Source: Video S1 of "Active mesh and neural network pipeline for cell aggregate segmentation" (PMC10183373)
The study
The authors build an image-analysis pipeline that combines a neural network with deformable 3D surface meshes, to outline and track individual cells in small living cell aggregates. They apply it mainly to six organoids grown in Matrigel from healthy mouse mammary glands.

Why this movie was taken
It shows the segmentation of the first organoid (Movie 1). Membranes carried tdTomato and DNA was stained with SiR-DNA; imaging was by dual-view oblique plane light-sheet microscopy, every 11 min for about 24 h. The frames are a 3D rendering of computed meshes, not raw fluorescence: solid volumes are nuclei and wireframes are cell membranes. Nuclei were segmented automatically, then manually corrected and tracked; membrane meshes were fitted automatically from them. Colours appear to distinguish cells, but the paper does not give a colour key. Motion of the organoid's centroid has been removed from the view; no other motion correction is stated. Single panel, no printed clock or scale bar; a nucleus is about 8 µm across.

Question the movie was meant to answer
Can every cell and nucleus be outlined and followed through the recording, and what do the cells' positions, shapes and number do over that time?

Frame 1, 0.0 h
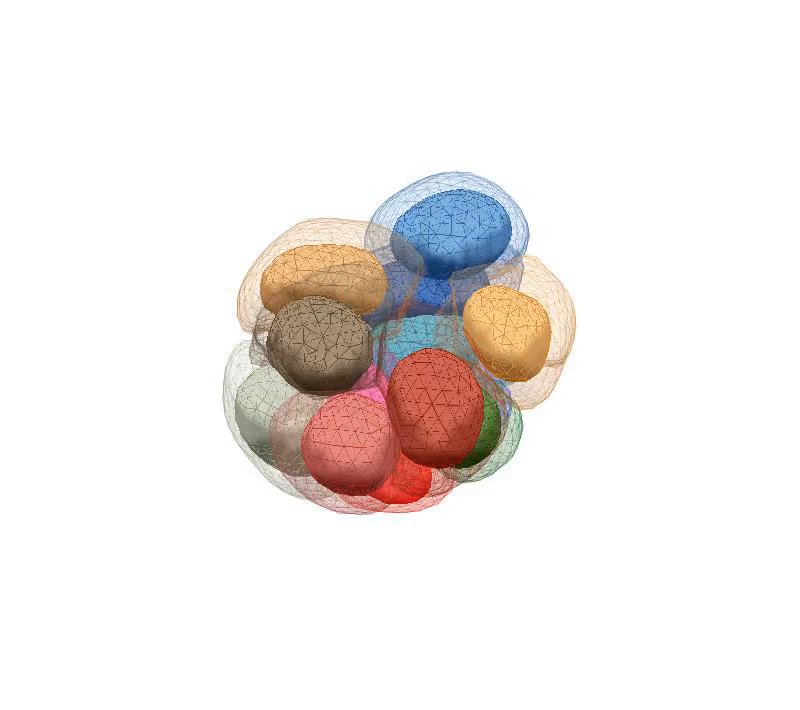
This is a very young mammary organoid, a ball of roughly a dozen epithelial cells about three nuclear diameters (25-30 µm) across. In other mammary cultures, cells in Matrigel hold one another through E-cadherin junctions and grip the laminin-rich matrix through integrins. Actomyosin tension in the cortex balances these adhesions and sets cell shape, while the matrix supports survival, polarity and proliferation. Such clusters commonly rotate, rearrange, divide and sometimes open a lumen. Following every nucleus and membrane for a day can test which of these happen here, and whether cell number rises.

At the start the cluster is compact but not smoothly rounded. Neighbours press together along shared faces, while their free surfaces bulge outward, most strongly in one cell at the edge, so cortical tension is probably still rounding individual cells against their adhesion. At least twelve nuclei can be made out, some partly hidden behind others, and those deeper ones leave no obvious lumen from this view. The nuclei are smooth and round to oval, with none condensed into a plate or splitting into a pair, which suggests interphase, although fitted meshes would hide chromatin texture. Some nuclei are elongated along the cluster's surface, perhaps because their cells are flattened there.

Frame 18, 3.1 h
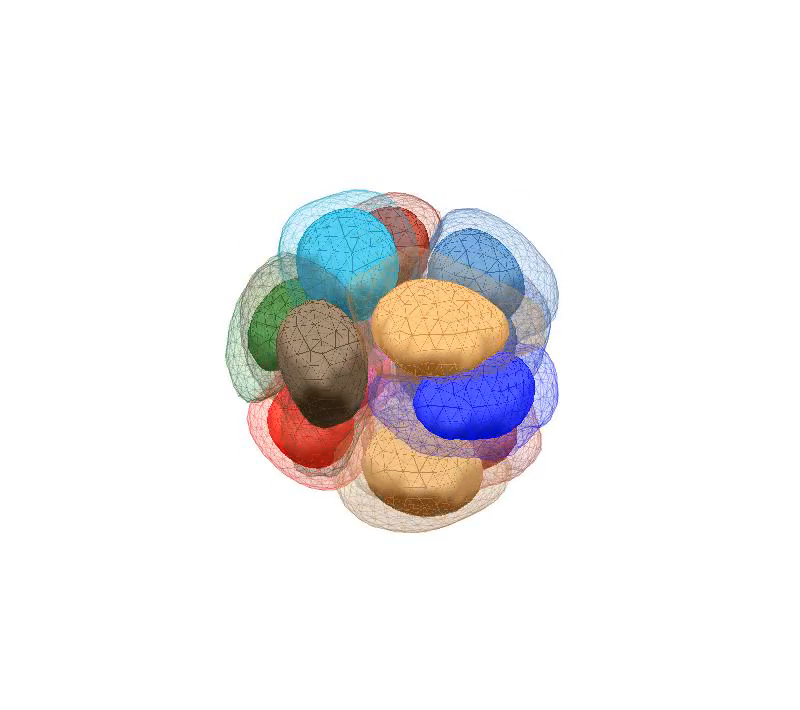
The organoid is rotating, with its cells migrating together around the ball. Cells on the near side travel over the edge and out of view, while others come up from behind: one nucleus deep on the far side at 0.5 h is at the front by 3.1 h, very roughly half a turn in 2.5 h for that cell, although near-face nuclei average only about 40-50° per hour. The axis tilts, because near-face cells first slide sideways and by about 2 h come over the top and downward. The brown-coded cell barely shifts throughout, so it probably lies near the later axis and lags behind the earlier slide.

Many neighbours stay together, as expected if junctions transmit each cell's pull, but some change partners, suggesting shear on top of the turning. Small groups of mammary epithelial cells are known to rotate coherently (PMC10903482); that crawling against the matrix drives it here is my guess. Only centroid motion is removed from the view, so the turning belongs to the organoid.

The bulging cell is drawn in by 0.5 h, perhaps by adhesion, though its new orientation contributes. Thirteen nuclei can be told apart by then, and no division is evident.

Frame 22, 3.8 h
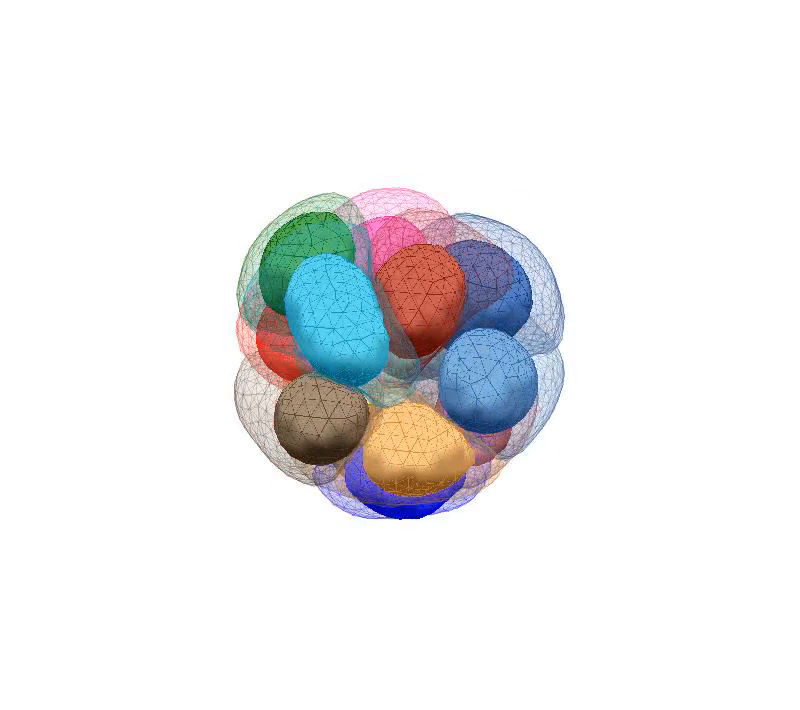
The organoid speeds up and now turns by one coherent roll. Cells on the near side all travel downward together while those on the far side rise, and cells brought over the top come onto the near face as others pass underneath. The fastest nuclei cover roughly 10 µm in about 40 min, and together the near-face nuclei turn some 60° in that time, or about 80-90° per hour against 40-50° before. The cells' drive has therefore probably strengthened or become better aligned. Most neighbours on the near face keep their order, and one rigid turn accounts for nearly all of this motion, probably because junctions couple the cells' traction.

The cell I placed near the axis now moves down too, though less than its neighbours, so the axis has shifted relative to it.

Several nuclei change outline, mostly as expected from being seen at new angles, but one long nucleus also shortens along the apparent axis, hinting at reorientation or deformation. No nucleus splits.

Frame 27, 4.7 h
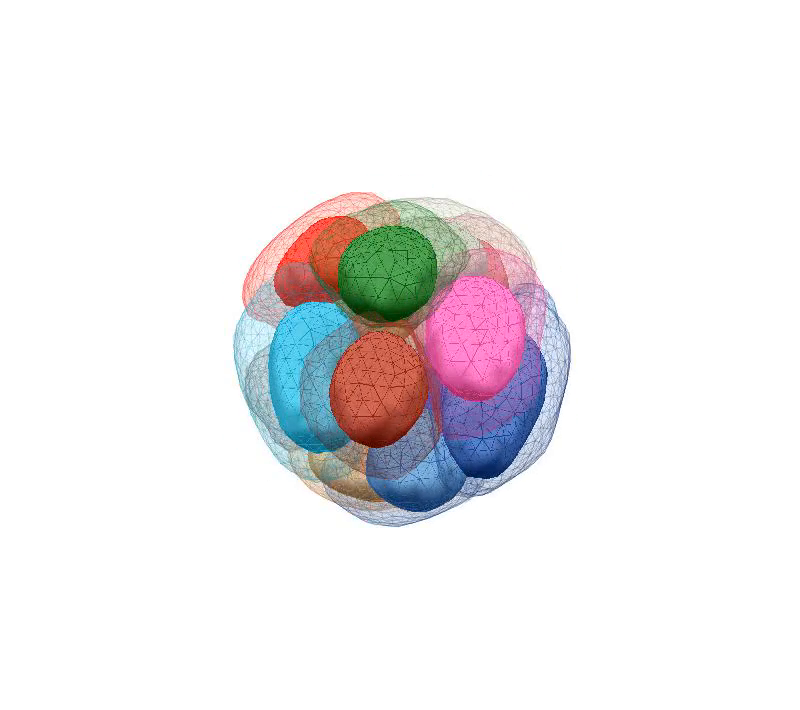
The organoid keeps rotating, but its axis has tilted again, adding a clockwise swirl to the downward roll until both are about equally strong. Cells at one flank climb, those at the top cross sideways and come forward, those at the opposite flank descend, and lower cells sweep back and underneath. The long nucleus beside the climbing flank shifts least, so the axis probably now emerges near it. Since the fastest nuclei still cover about 10 µm in 55 min and the turning stays near 80° per hour, the drive persists while its direction drifts. Presumably the cells' pulls on the matrix do not balance around a fixed axis.

Neighbours largely keep their order, so junctions probably still couple them. That long nucleus narrows as it nears the edge, as expected if it is flattened parallel to the surface. Clefts between bulging cells become shallower in outline, perhaps through closer packing, though new orientations also contribute. No nucleus divides; those lost from view pass behind others.

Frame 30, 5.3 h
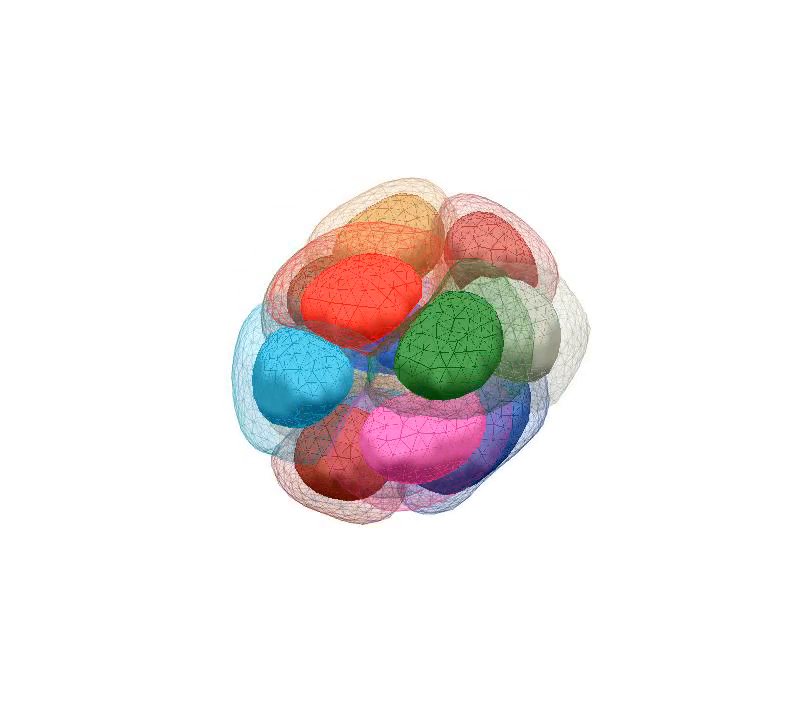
The organoid keeps turning with its downward roll and clockwise swirl combined. On the near face, a ring of cells circulates in order: upper cells come forward and shift sideways, the flank cell sinks toward the bottom, and the lowest slides toward the opposite side, while others rise over the top from behind. The fastest nucleus covers about 9 µm in 33 min in nearly equal steps, so the drive is steady.

The turning is not rigid. Two cells that were stacked near the middle draw apart, exposing a deeper nucleus. The exposed region contains membranes, so it is no evidence of a lumen. The sinking cell's nucleus turns lengthwise and flattens, with a slight indentation facing the cell above, so it is probably squeezed by that neighbour.

The long nucleus near the apparent axis now looks round while barely moving; tilt or true rounding could explain this, and neither shows mitosis. Clefts deepen again in outline, so the closer packing I suggested was at most transient. No nucleus divides.

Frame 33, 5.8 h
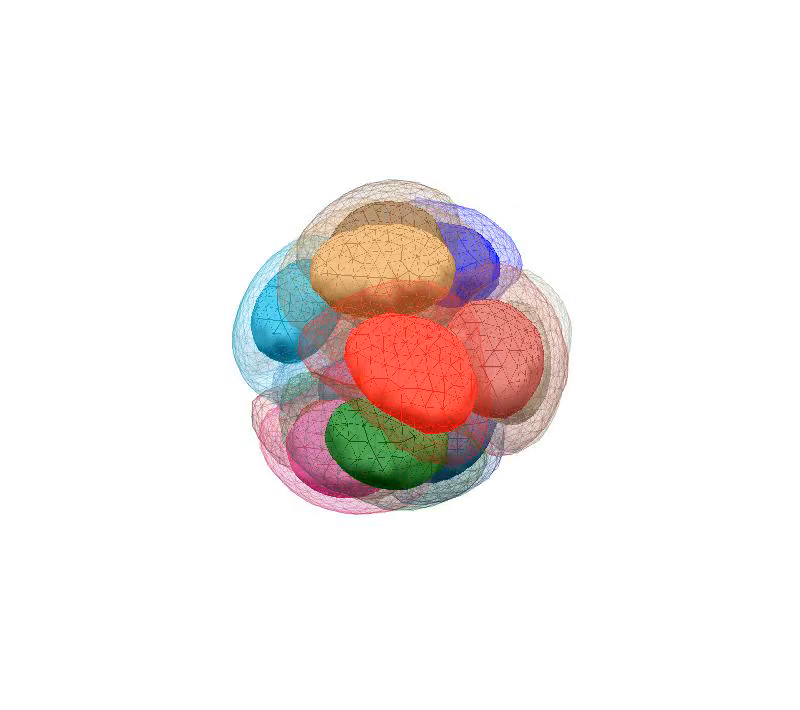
The organoid now turns at its fastest so far, about 105° per hour, with the downward roll and clockwise swirl still combined. The cyan-coded flank cell barely moves at first, then climbs increasingly fast, so the axis has probably shifted away from it. Opposite-flank cells descend, lower cells sweep sideways and under, and far-side cells rise over the top. The green-coded nucleus, among the fastest, covers about 10 µm in half an hour, so the drive stays strong while its direction wanders.

The cells also shear. The green-coded cell moves from beside the red-coded cell to beneath it as another descends alongside. Late on, the red-coded nucleus slides and swings its long axis clockwise, while the nucleus just above shifts the other way. Rigid turning explains that poorly, so junctions between these neighbours probably yield or remodel.

Nuclei broaden toward the front and narrow at the edge, as expected if flattened along the surface. The nucleus emerging behind the top is probably the deep one exposed earlier, not a daughter; no division is visible.

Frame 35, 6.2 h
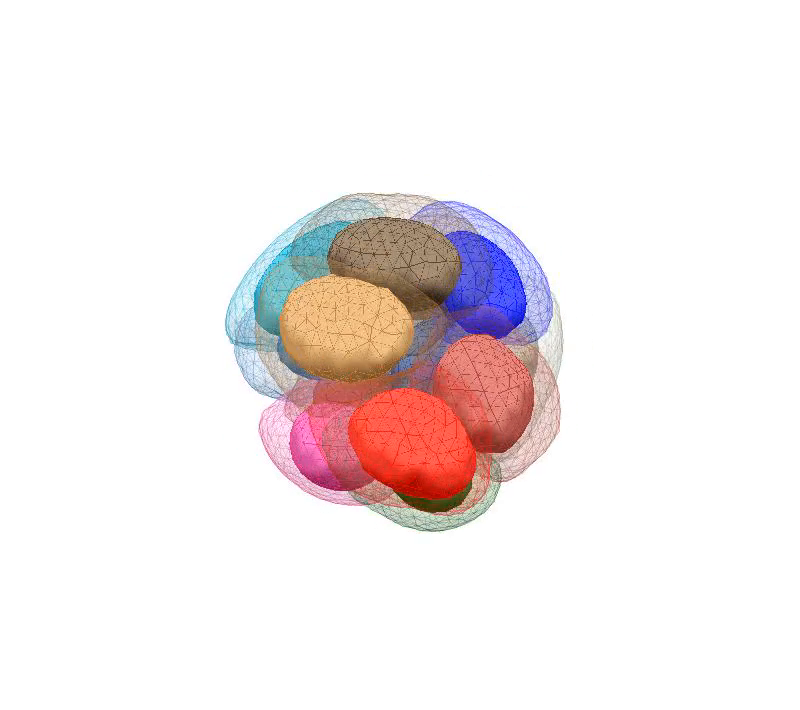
The organoid keeps turning, but the clockwise swirl fades and the downward roll dominates again. The tan- and red-coded nuclei each descend about 6 µm in 22 min, close to the earlier rate. The brown- and blue-coded cells come over the top onto the near face, while the cyan-coded cell climbs and passes behind. Collective drive therefore seems steady while its direction wanders.

The cells still slip past one another. The magenta-coded cell stays nearly still, perhaps near the axis, as the red-coded one descends beside it and covers most of the green-coded nucleus. The tan-coded cell shifts away from its salmon-coded neighbour, opening a view of deeper membranes and nuclei, so this widening gap is not a lumen. Contacts probably remodel as those cells part.

The red-coded nucleus swings steeper, then back, and gains a shallow dent beside the green-coded one; squeezing is possible, though mesh fitting could contribute. No division is visible, and the bluish nuclear fragments seen behind the tan-coded cell cannot be counted as daughters.

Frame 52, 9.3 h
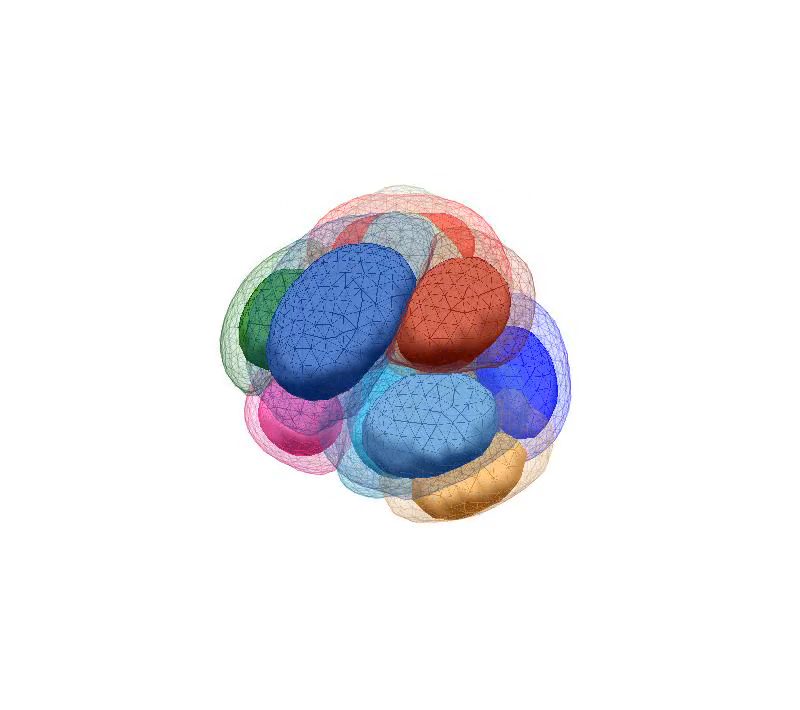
The organoid sustains a fast downward roll, near 90-100° per hour, until about 8.2 h; then its turning falls to roughly 50° per hour while individual cells keep rearranging. The cyan-coded cell comes over the top, crosses the near face and reaches the bottom. The red-coded cell leaves underneath and later appears behind the top, about half a turn since 6.7 h. The deep-blue-coded cell stays at one flank, so the axis probably emerges near it.

The steel-blue nucleus moves about 8 µm in the half hour before 8.2 h, but only 2-3 µm in the next and almost none after, although it remains on the near face. Meanwhile the large medium-blue nucleus covers about 9 µm in an hour, circling from one side of its brick-coded neighbour to the other. Such partner exchange suggests that remodelling junctions let cells slip; perhaps their traction is now less aligned.

That large nucleus, about 14 µm long in this view, may be growing before division or lie flattened face-on. No division is visible: the earlier bluish fragments probably belonged to the two separate blue-coded nuclei now exposed.

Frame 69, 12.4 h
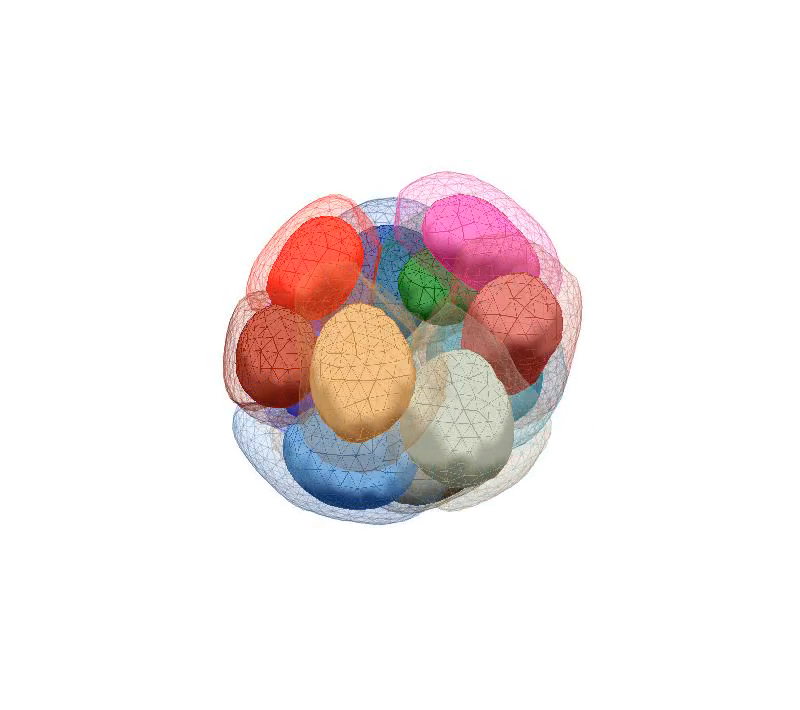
The organoid keeps turning at the reduced pace it fell to after 8.2 h, about 40° per hour at first and about 60° after 10.9 h, so it slowed rather than stopped. The axis tilts again: near-face cells now slide sideways toward the red- and brick-coded flank as well as downward, with a clockwise swirl. The steel-blue cell first moves out to the opposite flank, then descends and crosses underneath. The magenta-coded cell rises into view behind the top and crosses it, while the pale cell sinks. A lower tan-coded cell sweeps toward the flank by 10.9 h. Traction is probably still shared between the cells but weaker or less aligned than during the early peak.

Cells also intercalate. A second tan-coded cell comes over the top, passes between the red-coded and pale cells, then settles between the brick-coded and pale cells as the brick-coded cell moves aside. Rigid turning cannot easily explain this, so junctions probably remodel. The opening above it exposes deeper nuclei, not a lumen.

The large medium-blue nucleus looks nearly round by 10.4 h without splitting, favouring my flattened-face-on reading over growth before division. About a dozen nuclei remain recognisable; no division is visible.

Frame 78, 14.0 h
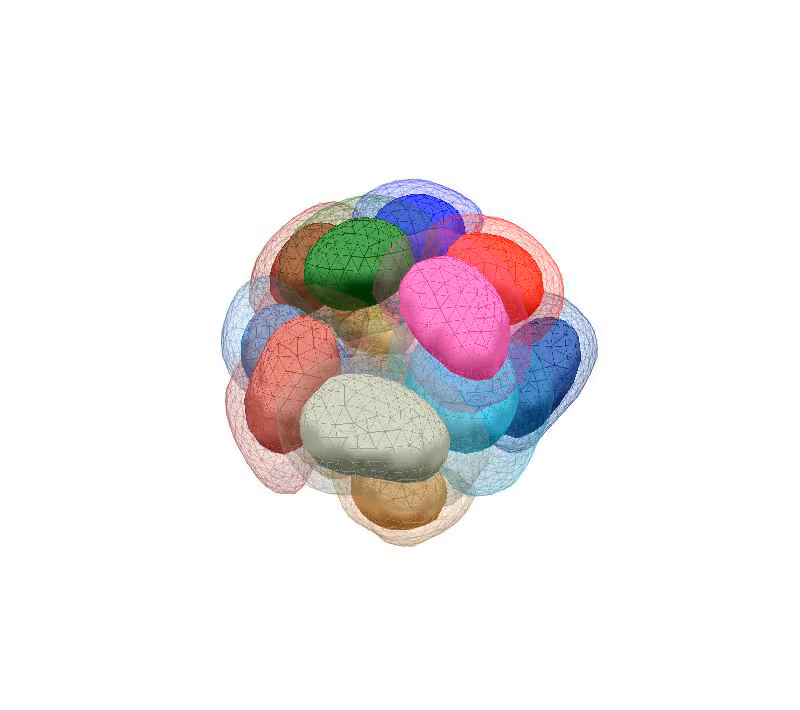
The organoid now turns mainly by a sideways roll, about 65° per hour: near-face cells slide toward one flank while others pass the opposite way over the top, and a weaker clockwise drift carries the rim. The salmon-coded cell covers about 18 µm in 1.6 h, passing above its pale neighbour to the far flank, and the pale cell later follows. The red-coded cell crosses the top, the magenta-coded cell sinks along one flank and the steel-blue cell climbs the other.

The tan-coded cell leads the slide to the flank, then sinks and crosses the underside against the clockwise drift at about 2-3 µm per 11 min. It may partly be rounding onto the far side, which a sideways roll would carry back, but it moves too fast at the rim for that alone. Cells therefore probably also crawl over one another while junctions remodel.

As the salmon-coded cell leaves, the green-coded cell, previously buried behind it and the red-coded cell, comes to the near face, perhaps inserting into the surface layer. The gap below it shows deeper membranes and a nucleus, not a lumen.

The pale nucleus swings from upright to crosswise and lengthens to about 12 µm, through squeezing or a new viewing angle. About twelve nuclei remain visible; none divides.

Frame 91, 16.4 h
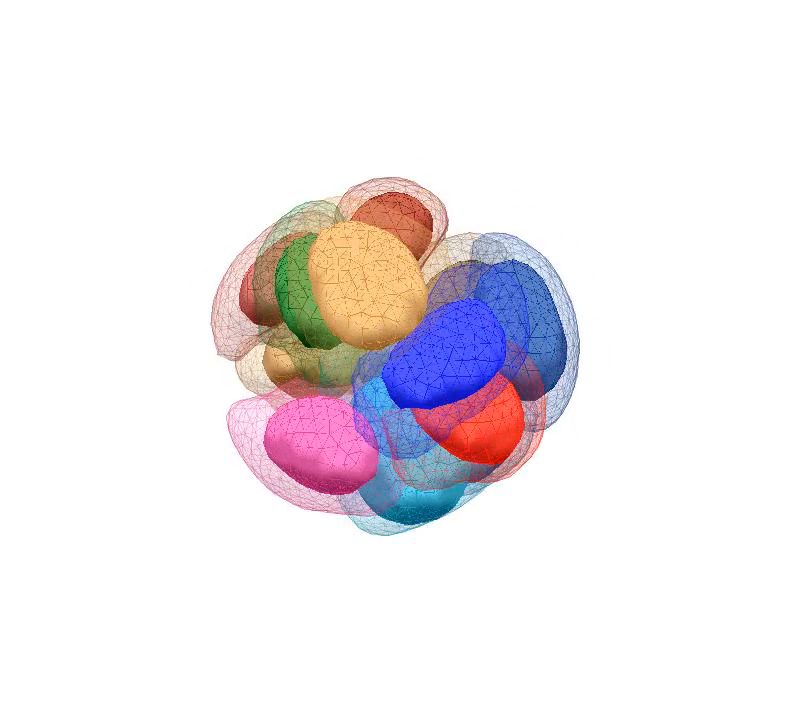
The organoid nearly pauses, turning only about 30° per hour until 15.3 h, then restarts collective turning at about 60° per hour as an oblique roll that carries near-face cells downward and across, with a weaker clockwise swirl. The magenta-coded nucleus shifts only about 2 µm before 14.7 h, then speeds up to roughly 4 µm per 22 min by 15.6-16.4 h as it crosses toward the lower flank. The pale cell passes behind the underside, a tan-coded cell comes over the top and the brick-coded cell, seen through the green-coded one until then, climbs to the upper edge. Traction has probably become aligned again, though the pace stays below the early peak.

The cells also keep exchanging neighbours. The deep-blue-coded cell descends from the top, passes in front of the red-coded nucleus and extends toward the magenta-coded cell, separating cells that began side by side. Its nucleus lengthens as it advances, perhaps squeezed or simply seen side-on.

The green-coded nucleus swings upright between 15.6 and 16.0 h, then is partly covered by the incoming tan-coded one, so the surface insertion I suggested was at best temporary. Outer clefts deepen by 16.4 h, but no division or lumen is visible.

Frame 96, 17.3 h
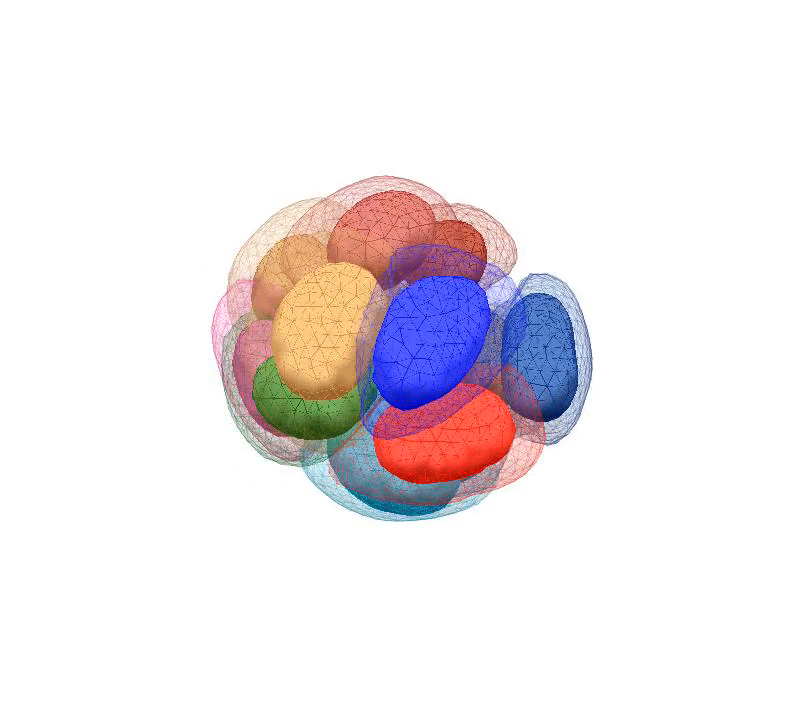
The organoid's collective turning slackens again to roughly 25° per hour, leaving cells that move mostly relative to one another. On one side of the near face the green-coded nucleus descends about 9 µm, most of it before 16.9 h, then slows. The magenta-coded cell slips behind it and rises, while the salmon-coded cell travels up to the top edge. The medium-blue cell at the opposite flank shifts only 2-3 µm. Cells are thus still motile, but their traction is probably poorly aligned.

The deep-blue cell does not share that descent. It sinks slightly, then climbs back after 16.9 h as its tan-coded neighbour moves down and away, and its nucleus swings upright against the earlier clockwise swirl. Such opposed motion suggests slippage and perhaps a local pivot around its contacts. The green-coded cell now lies where the magenta-coded one met the deep-blue cell, so contacts there have probably remodelled.

The cleft above the magenta-coded cell closes as the green-coded cell moves in, while another opens beside the medium-blue cell: the deeper clefts at 16.4 h were not lasting loosening. No division or lumen is visible.

